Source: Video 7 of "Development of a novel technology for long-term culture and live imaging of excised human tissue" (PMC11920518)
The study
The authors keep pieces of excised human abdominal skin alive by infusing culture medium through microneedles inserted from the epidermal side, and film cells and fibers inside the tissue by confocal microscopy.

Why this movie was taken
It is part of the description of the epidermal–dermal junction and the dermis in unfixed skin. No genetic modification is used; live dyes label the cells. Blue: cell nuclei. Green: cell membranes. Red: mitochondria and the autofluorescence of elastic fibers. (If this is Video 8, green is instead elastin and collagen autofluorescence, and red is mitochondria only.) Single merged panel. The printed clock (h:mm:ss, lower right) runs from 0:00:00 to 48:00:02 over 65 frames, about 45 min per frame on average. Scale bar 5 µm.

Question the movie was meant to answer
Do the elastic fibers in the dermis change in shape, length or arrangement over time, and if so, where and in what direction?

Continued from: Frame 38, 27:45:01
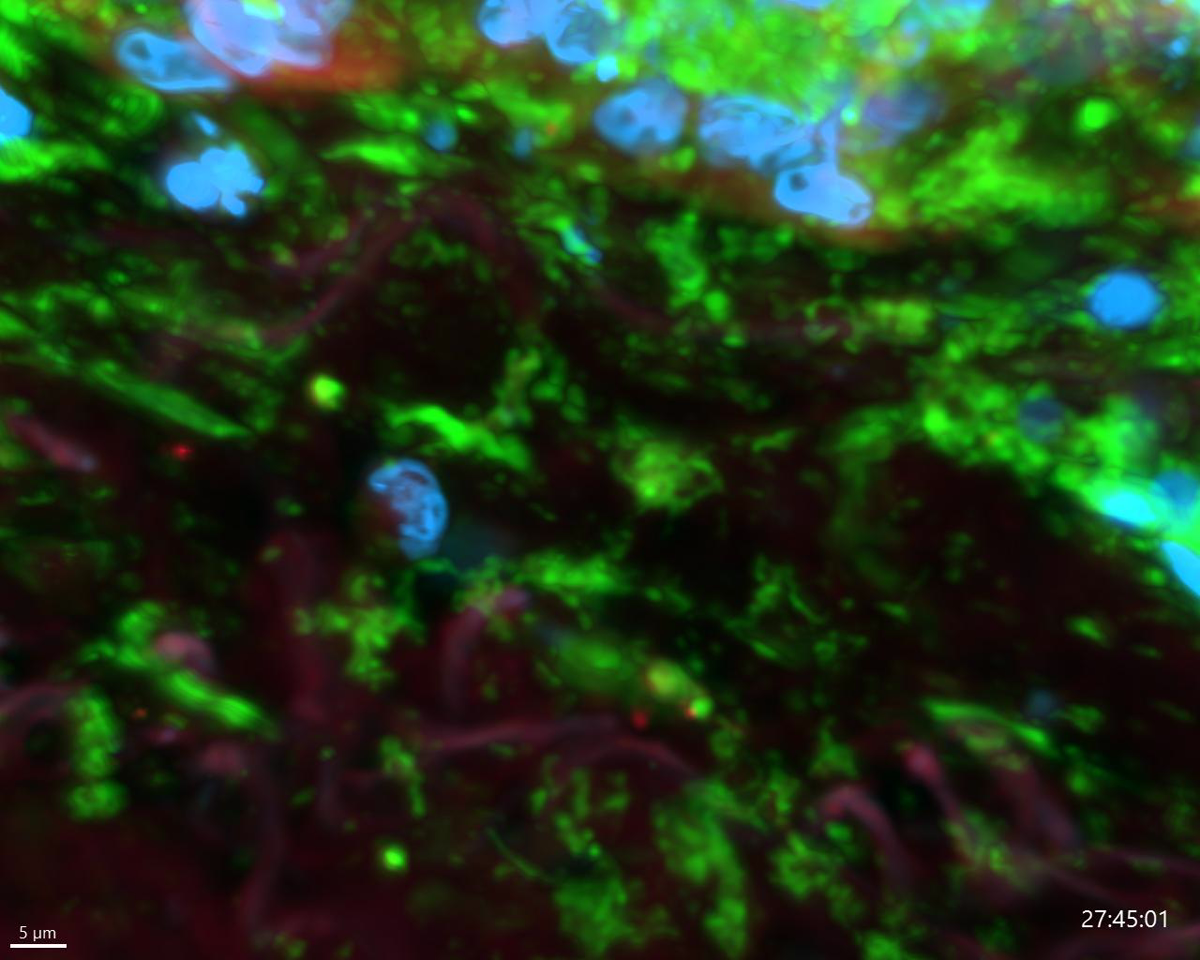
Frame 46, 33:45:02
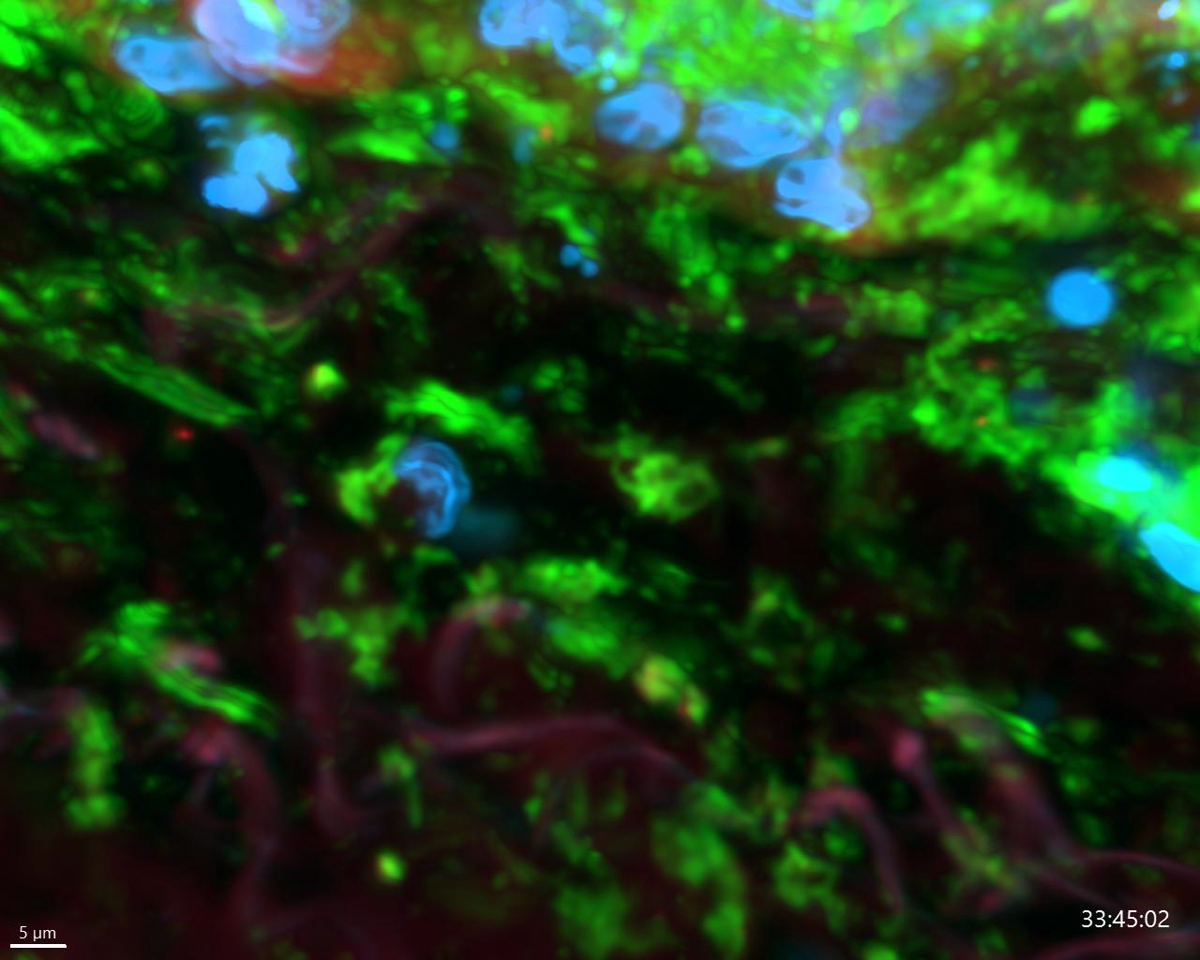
The dermis has largely stopped compacting. The whole tissue dips and recovers by about 1 µm, but relative to the epidermis the matrix around the elastic fiber's arch gains less than 1 µm and deeper matrix sinks about 1 µm, so the driving tension or fluid loss may be near balance. A thin strand now joins the hooked end of the arch's branch to the deeper network: short stubs at both ends at 31:30, a faint bridge at 32:15, continuous by 33:00. Bridging roughly 20 µm within 90 min is too fast for elastin assembly. The branch already continued steeply downward during the first half-day, so an existing fiber re-entering focus is more likely than growth.

The subepidermal cell moves independently. Its segmented nucleus advances about 6 µm sideways by 30:00, then backs up about 3 µm while rearranging its lobes and beads, and its rounded body elongates around 30:00 and rounds again. This favours a living, motile cell, although its chromatin remains as dense as when it broke up, so a dying cell moved by a phagocyte is not excluded. The smooth nucleus travels about 4 µm, mostly between 28:30 and 31:30, consistent with a lymphocyte.

The deep cell shifts about 2 µm sideways and toward the epidermis. From 30:00, membrane-dye signal flanks its mitochondria-rich pocket opposite the nucleus, from an extended process, dye-loaded vesicles or a focus shift.

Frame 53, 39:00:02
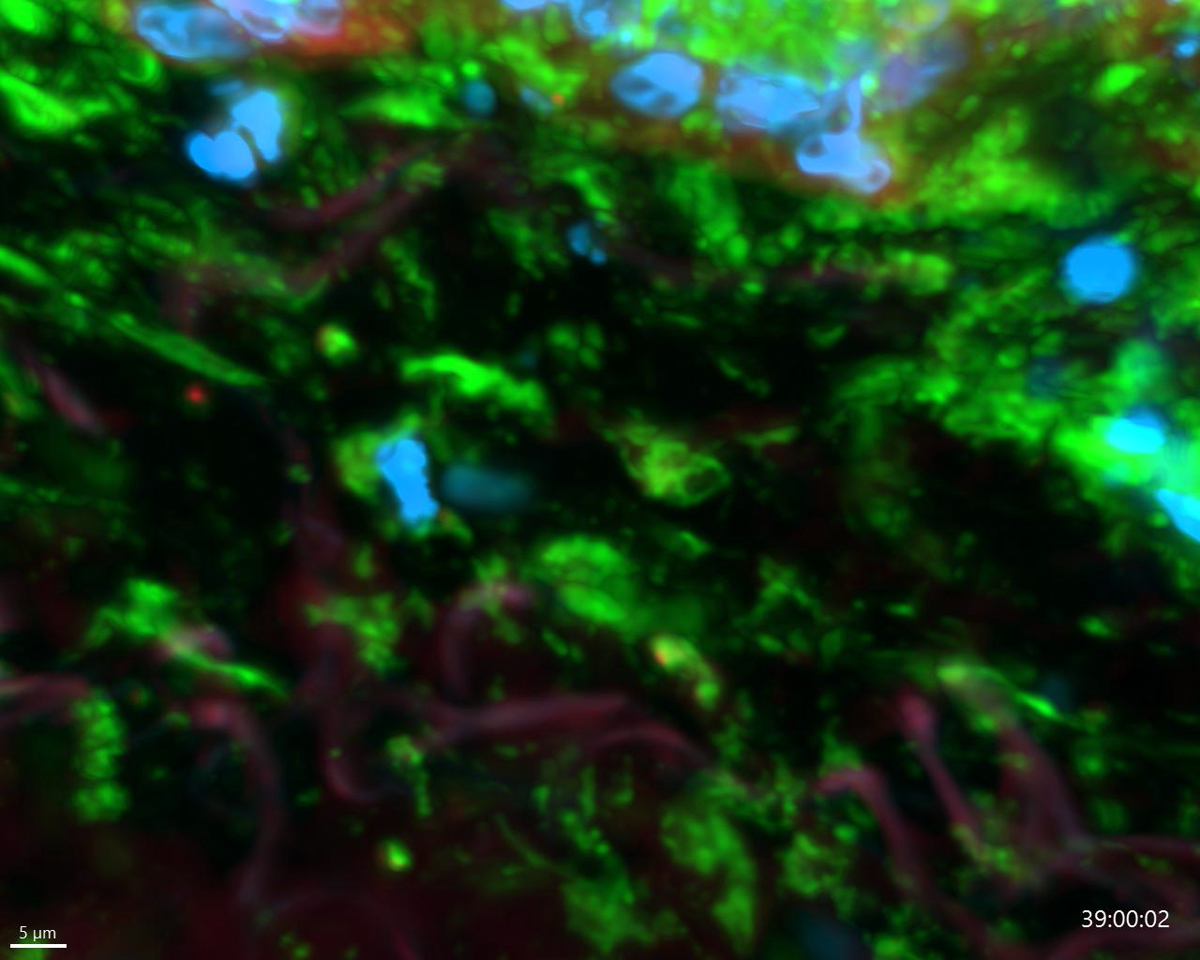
The deep, macrophage-like cell abruptly changes state, perhaps dying. Its horseshoe nucleus narrows by 35:15 and by 36:00 is a smooth, dense, waisted rod about 3 µm away, in the former mitochondria-rich pocket. Nuclear-dye brightness rises by about a third, that pocket's signal is lost, and the nucleus barely changes for the next 3 h after its long restless phase. Chromatin condensation with mitochondrial depolarization would explain this, and shrinkage of a dying cell could place the nucleus there. The nucleus has not fragmented, however, so a compacted living nucleus turned edge-on remains possible.

The segmented subepidermal cell still creeps about 3 µm sideways relative to the epidermis while its lobes consolidate into two or three smoother masses. The round nucleus now moves only with the tissue, and the stalked basal nucleus makes no progress.

The epidermis and the elastic fiber's arch rise together by roughly 3 µm, unevenly, while many deeper fibers lag by 1–2 µm. Compaction has not resumed; the dermis below the arch is being stretched instead. A second strand beside the arch sharpens, but a strand in this place was already visible in the first hours, so it is re-entering focus rather than forming. The linking strand stays continuous to 35:15, breaks at 36:45 and is thin at 39:00, which points to the plane, not to growth.

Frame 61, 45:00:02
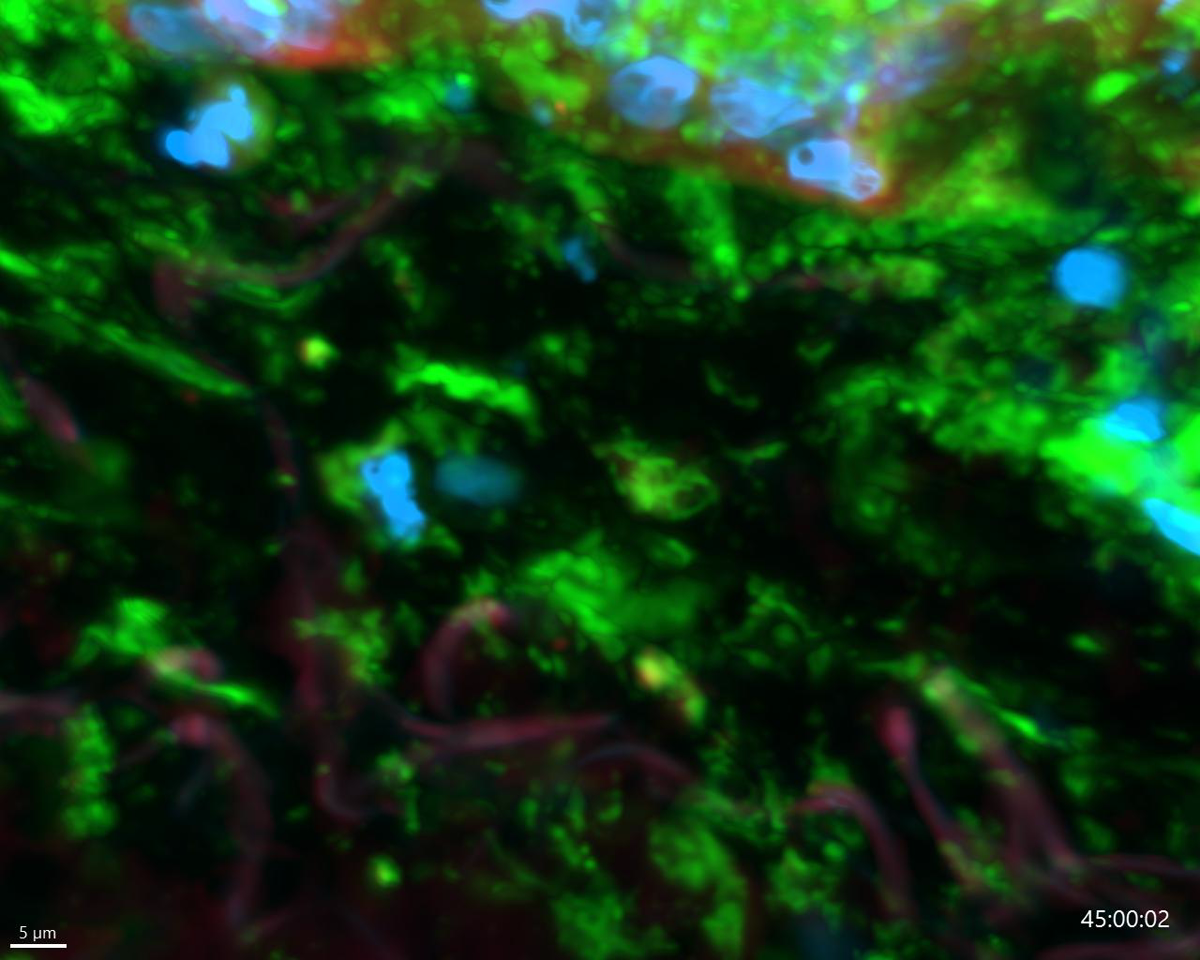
The dermis now moves little, but it is still stretching slowly. The whole tissue rises about 2 µm near 40:30 and sinks back; net over 6 h, the epidermis and superficial matrix sink less than 1 µm and most deep fibers about 1.5 µm, so the dermis below the arch lengthens by roughly 1 µm. The elastic fiber keeps its arch and hooked bend. The thin strand linking it to the deeper network comes and goes, continuous at 42:00–43:30 and interrupted at 45:00, as deep hooks sharpen too. A focus change, with less haze in the mitochondrial and autofluorescence channel, fits better than new elastin. Elastic fibers running perpendicular to the surface are described in the papillary dermis at trunk creases (PMC4815355).

The segmented, granulocyte-like nucleus still changes: its separated lobes rejoin by 39:45, keep reshaping, and creep about 2 µm sideways relative to the epidermis, within a faint rounded cell body.

The deep, macrophage-like nucleus stays dense and in place, nine hours after condensing, with only slight contour changes. Without fragmentation, classical apoptosis looks less likely; non-apoptotic death or a compact, quiet living cell remain possible.

The stalked basal nucleus keeps both its stalk, now fainter, and its round chromatin-poor pocket, and still makes no progress toward the epidermis, so the stalk may be a fixed nuclear deformation rather than a leading edge.

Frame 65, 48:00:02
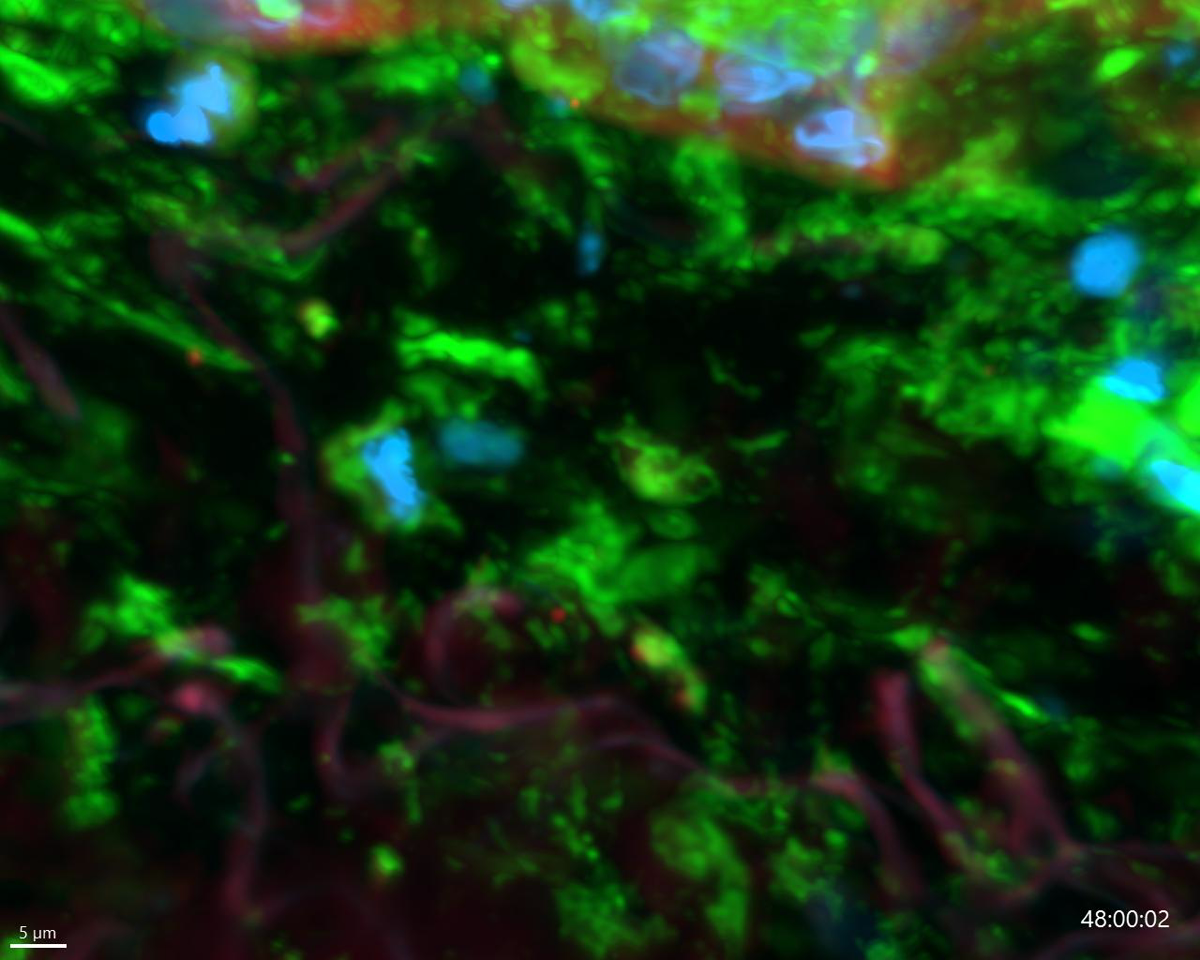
The dermis keeps stretching slightly in the last hours. After 45:00 (the 45:45 image repeats it), the epidermis and superficial matrix rise together by 2–3 µm, while many deep fibers rise only 1–1.5 µm, perhaps as fluid or tension redistributes. The elastic fiber keeps its bends, and the strand linking it to the deeper network is continuous again and thicker, over the same 20 µm or so as when it first appeared, as a nearby deep hook blurs. This again favours a focus change over growth.

The segmented nucleus creeps about 2 µm sideways relative to the epidermis and reshapes its lobes, so this granulocyte-like cell is probably still active at 48 h, though its chromatin has stayed dense since 11:15. The deep, macrophage-like nucleus stays dense and unfragmented, its fate unresolved. The basal nucleus still carries its stalk, while its round pocket opens into a notch, through reshaping or a new optical plane.

Over 48 h, then, the fibers changed position clearly, mainly toward the epidermis during the first day, through uneven tissue strain. The branch below the arch also folded into an S-shaped course, yet the distance from the arch's top to the branch's bend stays at 27–31 µm throughout, so real lengthening or remodeling is not established.

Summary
At the epidermal–dermal junction, keratinocytes rest on a dermal matrix in which collagen resists stretch, elastic fibers recoil, and stromal and immune cells work. The excised tissue behaves as a soft, unevenly strained material. By 21:45 the elastic fiber's arch had risen about 30 µm, against roughly 14 µm for the lowest epidermal nuclei, so the superficial dermis compacted against the epidermis. Whole-tissue movement contributed. Released tension, fluid redistribution or settling around the needles may have driven it. Strain became uneven by 27:45 and compaction largely stopped by 33:45, while the dermis below the arch stretched gradually to 48:00.

Some cells moved against the matrix. A subepidermal nucleus broke into dense pieces between 9:00 and 10:30, with a brief rise in mitochondrial-channel signal, yet the cell kept shifting to 48:00; apoptosis or a living granulocyte-like cell are both still possible. A deep, macrophage-like cell advanced between 15:00 and 16:30, became horseshoe-shaped by 21:45, then condensed by 36:00. Mitochondrial-dye signal faded in many epidermal cells, but bleaching, dye redistribution and depolarization cannot be separated.

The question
Partly answered. Elastic fibers clearly change position and spacing, mainly toward the epidermis and most in the first 22 h (compare 0:00:00, 14:15:01 and 21:45:01). The arch rises more than its far portion, so the strand tilts. The branch below the arch also changes shape: a gentle oblique course in the first half-day becomes a flatter S with a hooked end by 21:00, as if buckled by compaction. Its length does not visibly grow: from the arch's top to the bend it measures 27–31 µm throughout. Between 21:45 and 48:00, the distance from the arch to the deep horizontal strand grows by roughly 6 µm, indicating modest local stretch. The linking strand becomes continuous between 31:30 and 33:00, then breaks and returns (36:45, 42:00, 45:00, 48:00:02), and an earlier downward continuation of the same branch was visible, so focus explains it better than growth. The paper's caption speaks of elongation of elastin fibers; this single plane shows transport, folding and local stretch, but cannot establish true lengthening.

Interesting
1. The segmented subepidermal cell creeps about 10 µm against the epidermis between 11:15 and 48:00 and rearranges its lobes, yet its chromatin never regains its earlier texture. It may be a surviving granulocyte, perhaps activated by excision, or an apoptotic cell moved by a neighbour. Its elongation and backtracking near 30:00 make me lean toward alive, with moderate confidence. Live CD15 or CD66b labelling, with a caspase-3/7 reporter, would test both.

2. The deep, macrophage-like cell migrates, wraps its nucleus around a mitochondria-rich pocket, then condenses and loses that signal, without fragmenting over 12 h. It could be non-apoptotic death or a quiet cell turned edge-on. Confidence is moderate for the state change, low for death. CD68 or CD163 labelling, a membrane-impermeant death dye and z-stacks would help.

3. The superficial dermis compacts first, an elastic branch folds, and later the deeper dermis stretches, suggesting redistribution of fluid or tension. I am confident of uneven displacement, unsure of its cause. Three-dimensional strain mapping with varied infusion pressure, restored skin tension, or myosin inhibition could separate swelling, recoil and cell contraction.

